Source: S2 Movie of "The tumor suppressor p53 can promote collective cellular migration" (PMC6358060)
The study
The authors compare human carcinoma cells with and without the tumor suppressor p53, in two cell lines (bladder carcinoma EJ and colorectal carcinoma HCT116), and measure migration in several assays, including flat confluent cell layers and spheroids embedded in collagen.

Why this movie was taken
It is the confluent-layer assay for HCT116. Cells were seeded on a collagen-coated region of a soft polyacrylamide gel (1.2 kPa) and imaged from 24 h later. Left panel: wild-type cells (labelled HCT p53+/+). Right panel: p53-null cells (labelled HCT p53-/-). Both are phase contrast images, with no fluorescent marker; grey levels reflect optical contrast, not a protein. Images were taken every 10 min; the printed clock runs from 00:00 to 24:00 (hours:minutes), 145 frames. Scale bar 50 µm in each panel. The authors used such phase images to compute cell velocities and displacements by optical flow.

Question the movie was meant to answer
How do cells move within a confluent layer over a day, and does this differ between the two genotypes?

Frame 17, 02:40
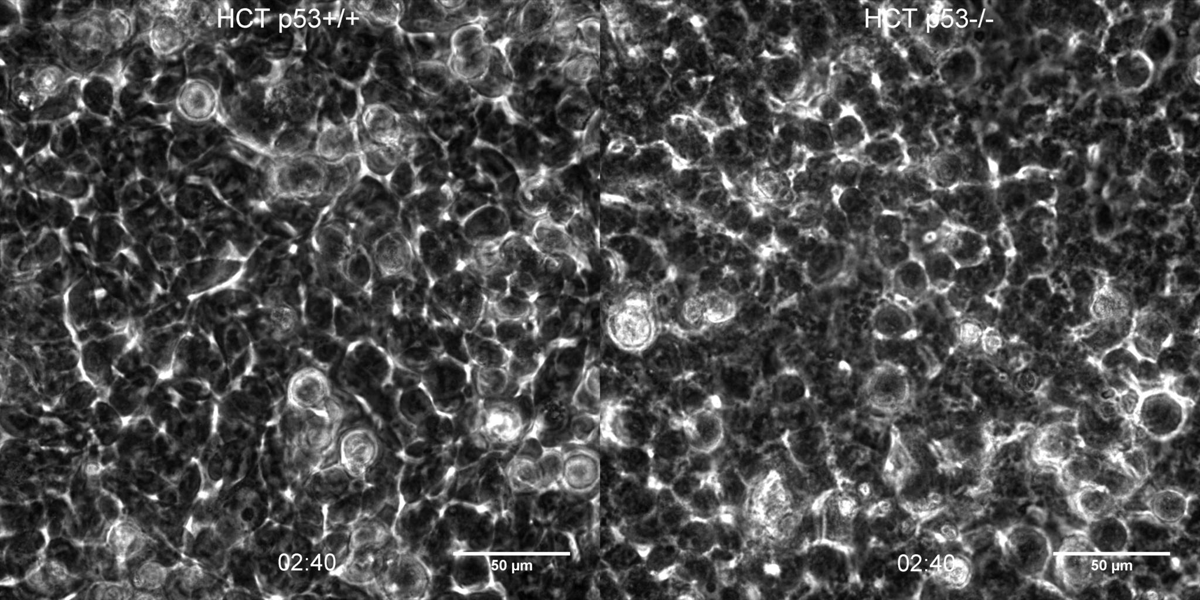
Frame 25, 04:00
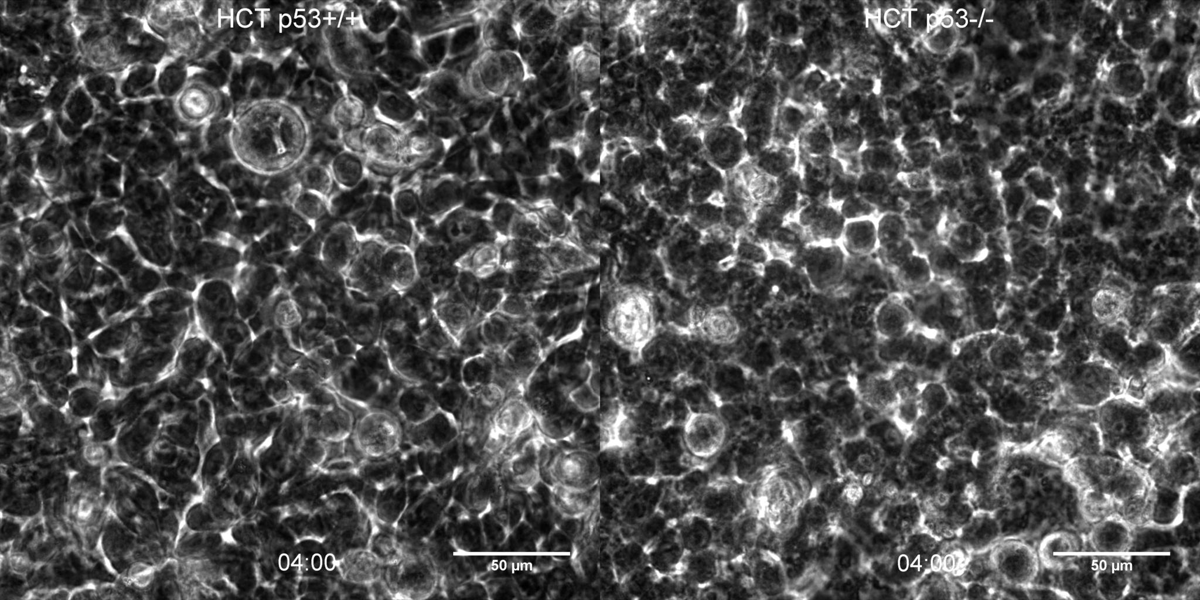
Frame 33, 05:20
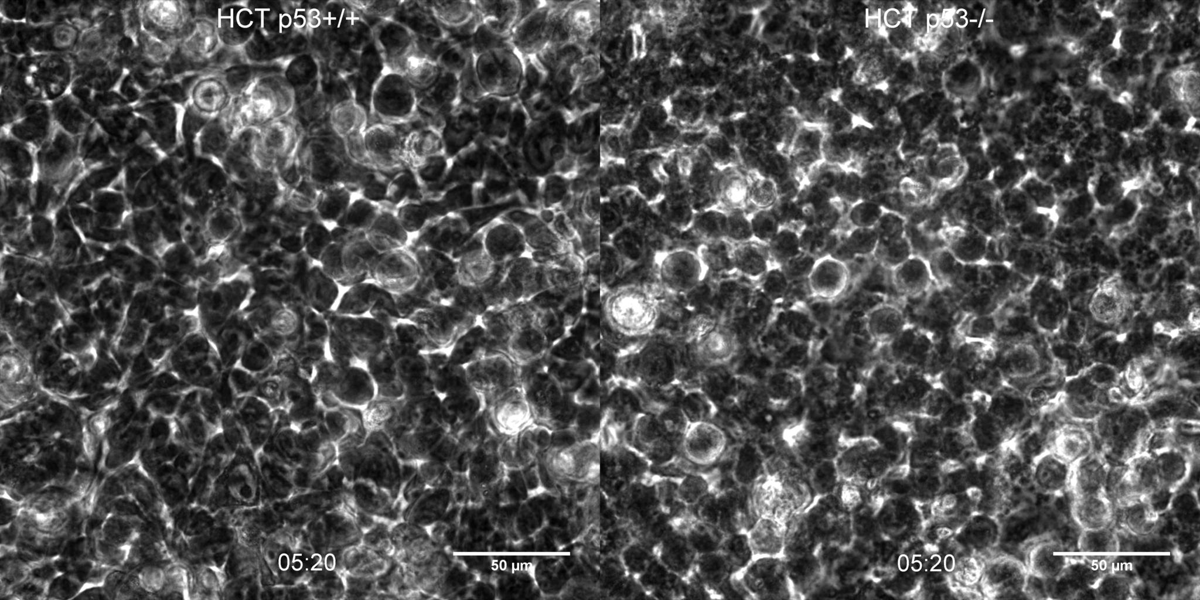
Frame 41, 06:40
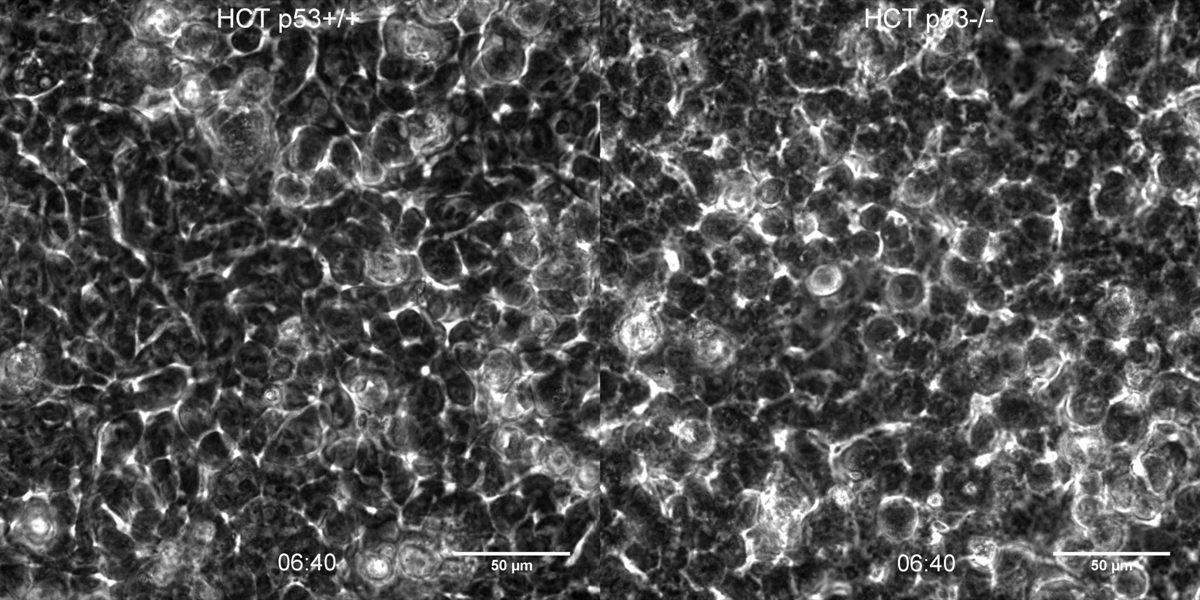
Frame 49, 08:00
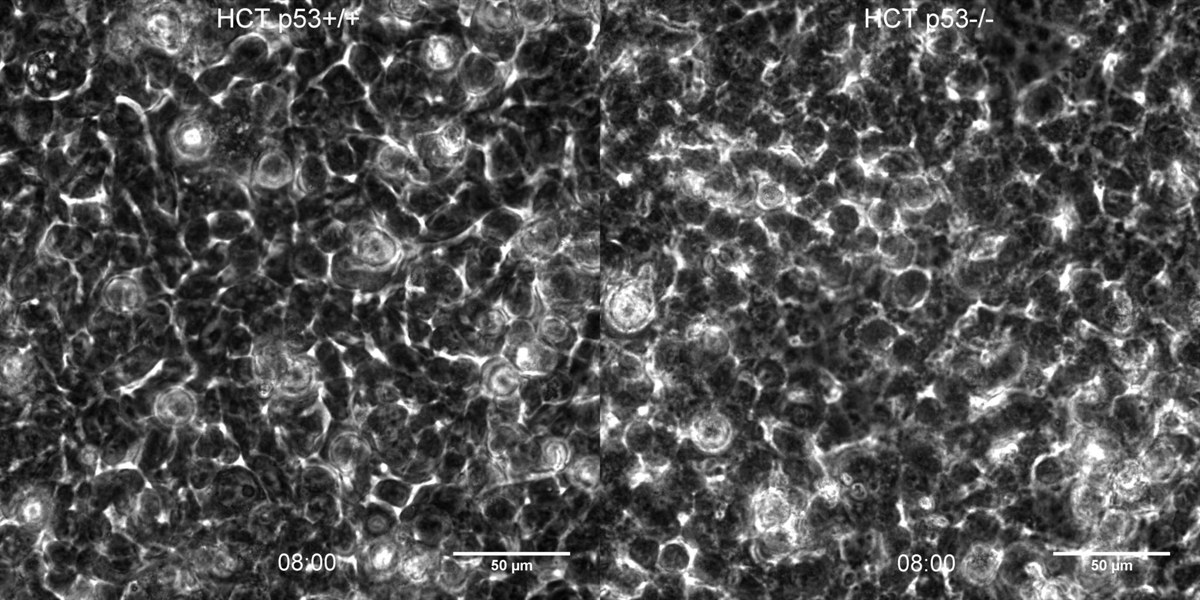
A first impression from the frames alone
A giant wild-type cell stays round for about 90 min with a notched interior, becomes lobed, then seems to merge back into one body. The cell is about 32 µm across with a sharp ring at 04:00 and a heart-shaped dark interior at 04:40. It becomes several lobes from 05:10 and one broad granular body by 06:50. Delayed, possibly multipolar mitosis with regressed cytokinesis would explain the sequence. It would be notable in p53-competent cells, because in other work p53 restrains the cycling of tetraploid cells. The cell had evidently entered mitosis, if the rounding is mitotic. DNA and spindle are not labelled.

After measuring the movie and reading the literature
A giant cancer cell rounds, lobes and re-spreads
One unusually large wild-type colorectal cancer cell, flat for over three hours, rounds into a sphere for about 100 minutes, breaks into lobes within one 10-minute frame, and spreads again into a broad granular patch; this is probably a slow division of a giant cell, but whether that division failed could not be tested because DNA and membranes were not labelled.

What could not be tested comes first: this movie has no DNA, spindle or membrane label, so mitosis, ploidy, multipolarity and fusion are inferences, and there is one cell in one field.

The sequence itself is real. In the wild-type HCT116 layer a large flat cell with a granular centre sits beside a persistent ringed cell from the start. Its border tightens at 03:20, and by 03:40 it is a sharp sphere about 31 um across. It is round in ten consecutive frames, 03:30-05:00. A notched dark interior is visible from 04:30. By 05:10 the circle has gone; at 05:20-05:40 two large lobes are clear and a third is possible. From 06:40 a broad granular body occupies the site and can be followed to about 11:10. Drift or splicing does not explain it.

Mitotic rounding is the best explanation. Five ordinary cells in the same panel round up and visibly split in two. The four whose start is visible were round for 3 to 7 frames, against ten for the giant; at 17-23 um across they have roughly a sixth to two fifths of its volume. Roundness alone is not proof: a null-panel cell stayed round for three hours without dividing. The ring forming from the cell's own border argues against a fluid dome, and hours of persistence argue against apoptosis.

Whether the lobes merged is open. A bright seam lasts until 06:30 and then cannot be seen, two-part appearances return later when identity is insecure, and the kymograph did not decide. After one ordinary division the daughters also lost clear borders within about 80 min, so a vanished seam does not show fusion. Failed cytokinesis and two overlapping daughters are about equally likely. Two lobes are sure; the notch may be optical, so multipolarity is only possible.

No second event of this size was found in either panel, and neither of the two EJ candidates viewed matched. Nothing can be said about p53.

The source paper uses the movie for optical-flow motion; the text searched and Figs 1, 2, 4, 5, S3 and S5 do not show the event. The nearest paper I opened showed 91% of induced binucleated, p53-competent HCT116 cells entering mitosis, with multipolar mitosis in 29%. Faulty divisions of polyploid cancer cells are filmed elsewhere. What remains new is a single spontaneous example. Histone and membrane reporters would decide between regression and overlap.

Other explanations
1. Mitosis of a giant cell with cytokinesis completed, daughters adherent or overlapping. Seen: seam in frames 38-40, two-part look in frames 76-84, ordinary daughters also losing clear borders. Against: continuous granular field in frames 41-64. About 0.45, as likely as failed cytokinesis.
2. Transient non-mitotic rounding or detachment, then re-spreading. For: no DNA label, long duration. Against: course shared with 5 visibly dividing cells, abrupt lobing. About 0.06.
3. Apoptosis or blebbing. For: bright irregular material in frames 32-34. Against: a broad body persists for hours. About 0.02.
4. Fluid dome, vacuole or cell-in-cell structure that bursts. For: sharp ring, notched content. Against: the ring forms by tightening of the flat cell's own border in frames 20-22. About 0.02.
5. Focus, drift or splice artefact. Against: a check. Below 0.01.

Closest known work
Nearest: PMC3208627 (opened). Induced binucleated HCT116 cells with wild-type p53: 91% entered mitosis, and multipolar mitosis occurred in 29%. Same: large p53-competent HCT116 cells enter mitosis, sometimes multipolar. Differs: cytochalasin-induced and H2B-labelled. What is left as new: one spontaneous, larger-than-neighbours example in an unlabelled confluent layer on soft gel, with uncertain cytokinesis.
PMC6721694 (opened passages): heat-stressed MGC-803 and MCF-7 polyploid cells from slippage, cytokinesis failure or fusion divide bipolarly or multipolarly. Same kind of event; other cells, applied stress.
PMC9957731 (opened passages): giant ovarian carcinoma cells with multipolar and restitution endomitosis without cytokinesis. Same kind of outcome; labelled, other tumour.
Abstract only: PMC5438690 (unsuccessful mitosis in spheroids), PMC13325660 (spontaneous multipolar mitosis), PMC8881269 (p53 and tetraploid HCT116).
The exact event was not found in the searches made.

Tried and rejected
Drift or splice artefact. Large-ring scan for a second case: none above 0.46. Of the others, WT frames 45-46 is an ordinary dividing cell; null frame 26 is a polygonal outline; null frame 116 was not viewed separately. Two objects noticed by eye were also rejected: a null cell that stayed round in frames 101-118 without dividing, which shows that roundness alone is not mitosis, and a multi-cell outline in WT frames 54-62. EJ scan: many hits, 2 viewed, no match. Kymograph across the lobes: inconclusive on fusion. Border loss as a test of fusion: fails, because an ordinary division also loses clear borders. Automatic ring tracks mix cell states, so durations were read by eye in 5 dividing cells. My first estimate of 3-6 times the volume and 2-3 times the duration rested on 2 cells; 5 cells widen it to about 2.5-6 times and 1.4-3.3 times. No genotype comparison was attempted.

